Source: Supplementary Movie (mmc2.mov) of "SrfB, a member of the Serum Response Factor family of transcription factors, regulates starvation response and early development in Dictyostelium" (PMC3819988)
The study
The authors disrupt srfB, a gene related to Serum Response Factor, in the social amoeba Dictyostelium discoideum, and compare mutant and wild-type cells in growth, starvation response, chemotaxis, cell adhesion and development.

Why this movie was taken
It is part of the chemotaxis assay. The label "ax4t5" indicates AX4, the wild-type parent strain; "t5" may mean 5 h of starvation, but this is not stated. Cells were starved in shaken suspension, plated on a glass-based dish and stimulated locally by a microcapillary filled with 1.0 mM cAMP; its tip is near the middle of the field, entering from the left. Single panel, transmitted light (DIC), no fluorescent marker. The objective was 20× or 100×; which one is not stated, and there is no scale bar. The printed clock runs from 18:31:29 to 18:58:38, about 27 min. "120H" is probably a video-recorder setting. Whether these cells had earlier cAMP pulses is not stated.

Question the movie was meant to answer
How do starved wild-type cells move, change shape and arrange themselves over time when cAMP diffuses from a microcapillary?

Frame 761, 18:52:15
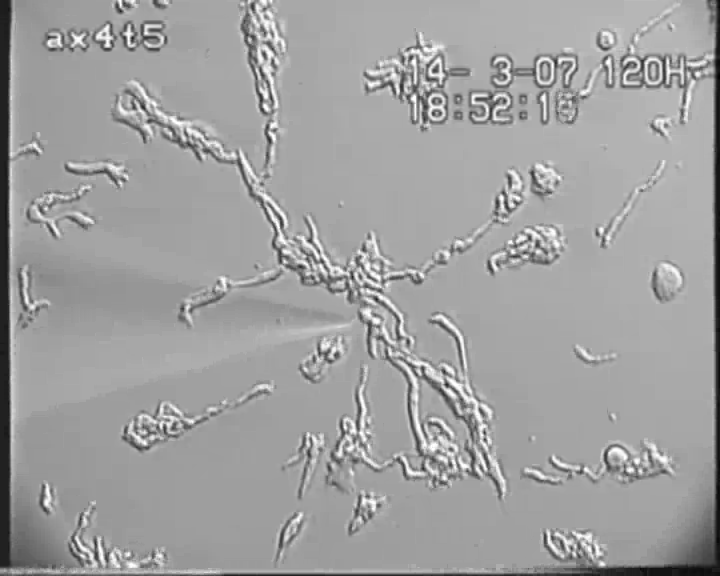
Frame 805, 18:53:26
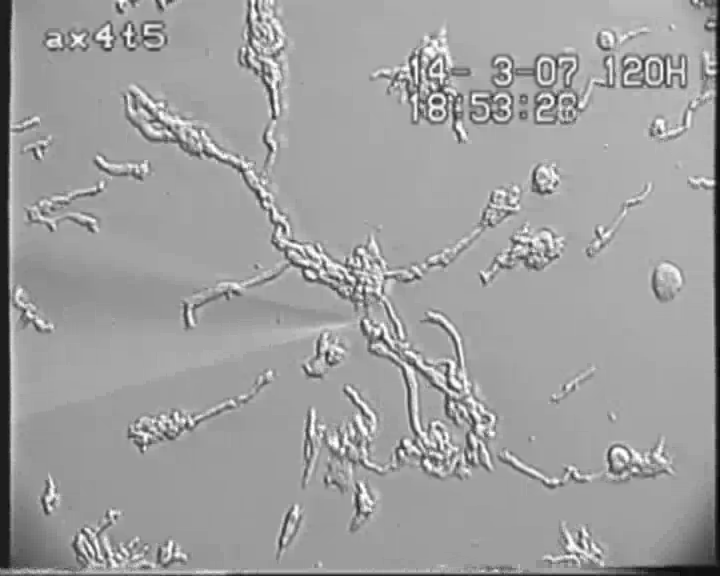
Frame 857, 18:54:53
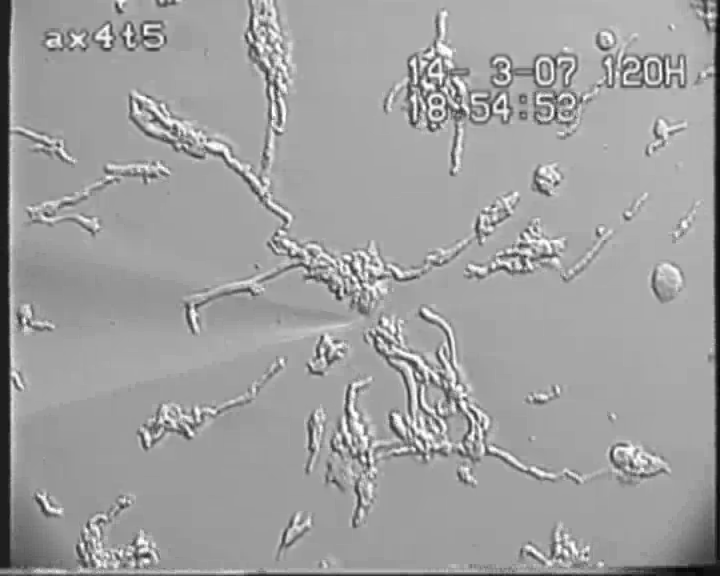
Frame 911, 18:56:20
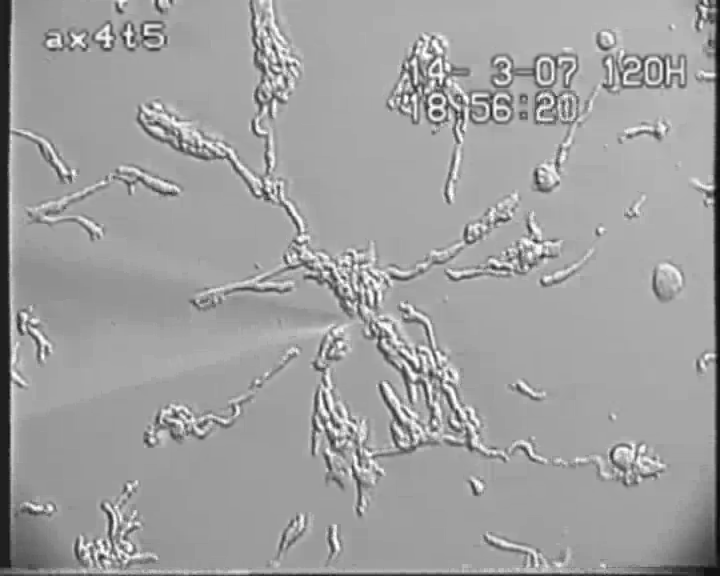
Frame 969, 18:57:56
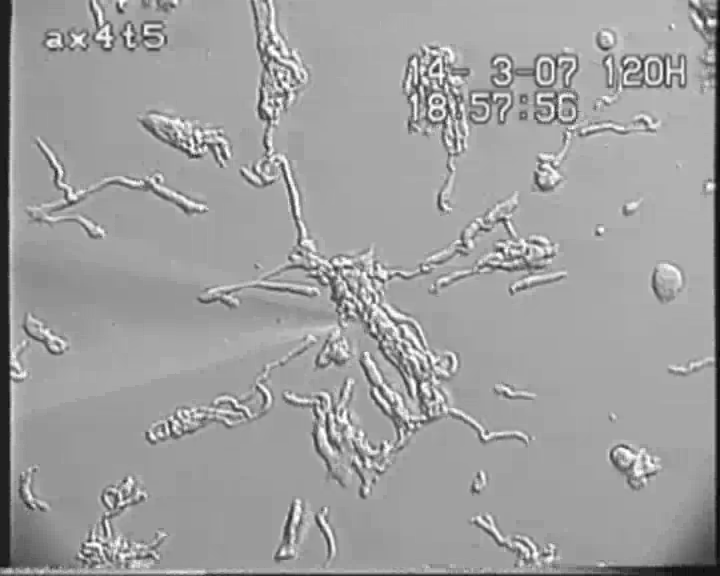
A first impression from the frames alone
A crosswise rear link lasts for minutes and pulls straight, while links at the source break repeatedly. Seen: from about frame 739 a zigzag strand joins the rear of the left-hand group to the rear of the shared column. By frames 853-911 it is straight, as if taut, and it still seems present in a shorter, thicker form at the end. Over the same period, contacts between the cluster and the lower stream's heads near the tip form and break several times. The notes call all adhesion reversible and do not say that lifetime depends on place. Inference: links between rears may last longer than front-to-rear or front-to-front links, because of different adhesion proteins, longer contact time or less active cortex. Such a tie could keep parallel fronts together as one group and slow them down.

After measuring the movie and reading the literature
Apparent cell tether is rebuilt by different cells
A strand that seems to tie the backs of two groups of migrating amoebae together for seven minutes changes its cells at least once, and the few contacts that could be timed give no sign that it outlasts contacts near the chemical source.

Three tests that the first reader's idea needs could not be made here: strand tension (laser cut), adhesion proteins (labels), and whether the tie slows the fronts, where my tracking failed. A proper survival comparison also needs more links than this movie has. What remains is one strand, in one movie.

Starved Dictyostelium cells crawl to a cAMP source in head-to-tail files. Something does bridge the left group and the rear of the lower column for most of frames 739-995, about seven minutes. Its material is not the same throughout. It is already present at frame 649 as the rear of the left file, and the left group meets it only at about 705-729. Between frames 797 and 827 the end of the left piece retreats 19 pixels in about 50 seconds, while another body advances from the column and fills its place. By eye, that body then flattens on the left group, two strands appear, one is lost and a thin one stays until left-group cells spread along it. So the bridge changed cells at least once. Against a clean break, the boundary is never more than a few pixels wide, so the two cells may have stayed in touch as their junction moved. Two continuity scores could not settle this.

Nor is a slack strand seen being drawn straight. It was nearly straight at 737-755, most bent at 785 (path/chord 1.44), and straight at 883-929 over a shorter span, 23-27 pixels instead of 33-38. A stretched cell end is the likely form, since both mutant clips show links thinned in this way and one of them parts; that is inference.

The contrast with the source is not supported by the five intervals I could time. At the source end contacts lasted 144 s and at least 157 s; at the rear at least 262 s, about 88 s and up to about 138 s. The longest and the shortest are both at the rear. The intervals are judged by eye and are not independent, so a modest difference is not excluded.

The source paper uses this assay for speed and direction and measures adhesion in suspension; Figs. 6 and 7 and the text read contain no link lifetimes. PMC7213982 already describes contacts lasting over five minutes in half of encounters, mostly tail-following. The best reading is ordinary, reversible stream contact with turnover of the bridging cells, about 80% likely. A bridge renewed by successive cells is the only possible novelty, and it rests on one measured handover.

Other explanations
1) One persistent tether pulled straight: about 7%. For: near-continuous bridging; boundary at the handover only a few px wide. Against: the strand material is replaced, two strands at 847-871, shorter chord when straight.
2) Rear links intrinsically outlast front links (csA, DdCAD1, quieter cortex): about 8%. For: at least 262 s is the longest of 5 intervals. Against: a rear link of about 88 s is the shortest, and the source-end intervals (144 s, at least 157 s) lie between. Five dependent intervals cannot decide.
3) The tie holds fronts together and slows them: untested. Automatic tracking of the left front failed because the mask merged with neighbours and returned the box edge; by eye the front wanders while the strand is slack and later. Attraction to the same source would suffice. About 3%.
4) Overlap without attachment: about 2%. DIC hides strands along one direction.

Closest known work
PMC7213982 (opened), nearest: in a non-chemotactic Dictyostelium mutant, half of two-cell contacts last over 300 s and almost 60% of those are head-to-tail; in tgrB1 nulls 80% end before 300 s. It states that tail-following was already described in wild-type streams. Same: reversible tail-following contacts lasting minutes. Different: no chemotaxis, no comparison of rear-rear with front links, no tension. Left as new: only that one bridge between parallel files was rebuilt by other cells, a single anecdote.
PMC3316131 (opened at passages): csA and DdCAD1 adhesion background; no contact lifetimes in the passages read.
PMC5445419 and PMC9344532 (abstracts in search only): head-to-tail streams with rear-localised signalling.

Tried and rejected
Gradient connectivity: smoothing and the DIC halo bridge small gaps; its lack of a dip was not used, though taken at face value it goes against a full break. Bright/dark ridge bottleneck: near zero at 771-791 where the strand is visible, so rejected. Left-front tracking to test slowing: mask merged with neighbours and returned the box edge, so uninformative. Automatic right-end detection in the handover test mostly failed (-1); only the left-end positions and the kymograph were used. Path tracing needed hand-set ends, and some traces at 721-737 cut across the left group. Survival curves by link type: not run, too few independent links. Labelled adhesion proteins and laser cutting cannot be done here.

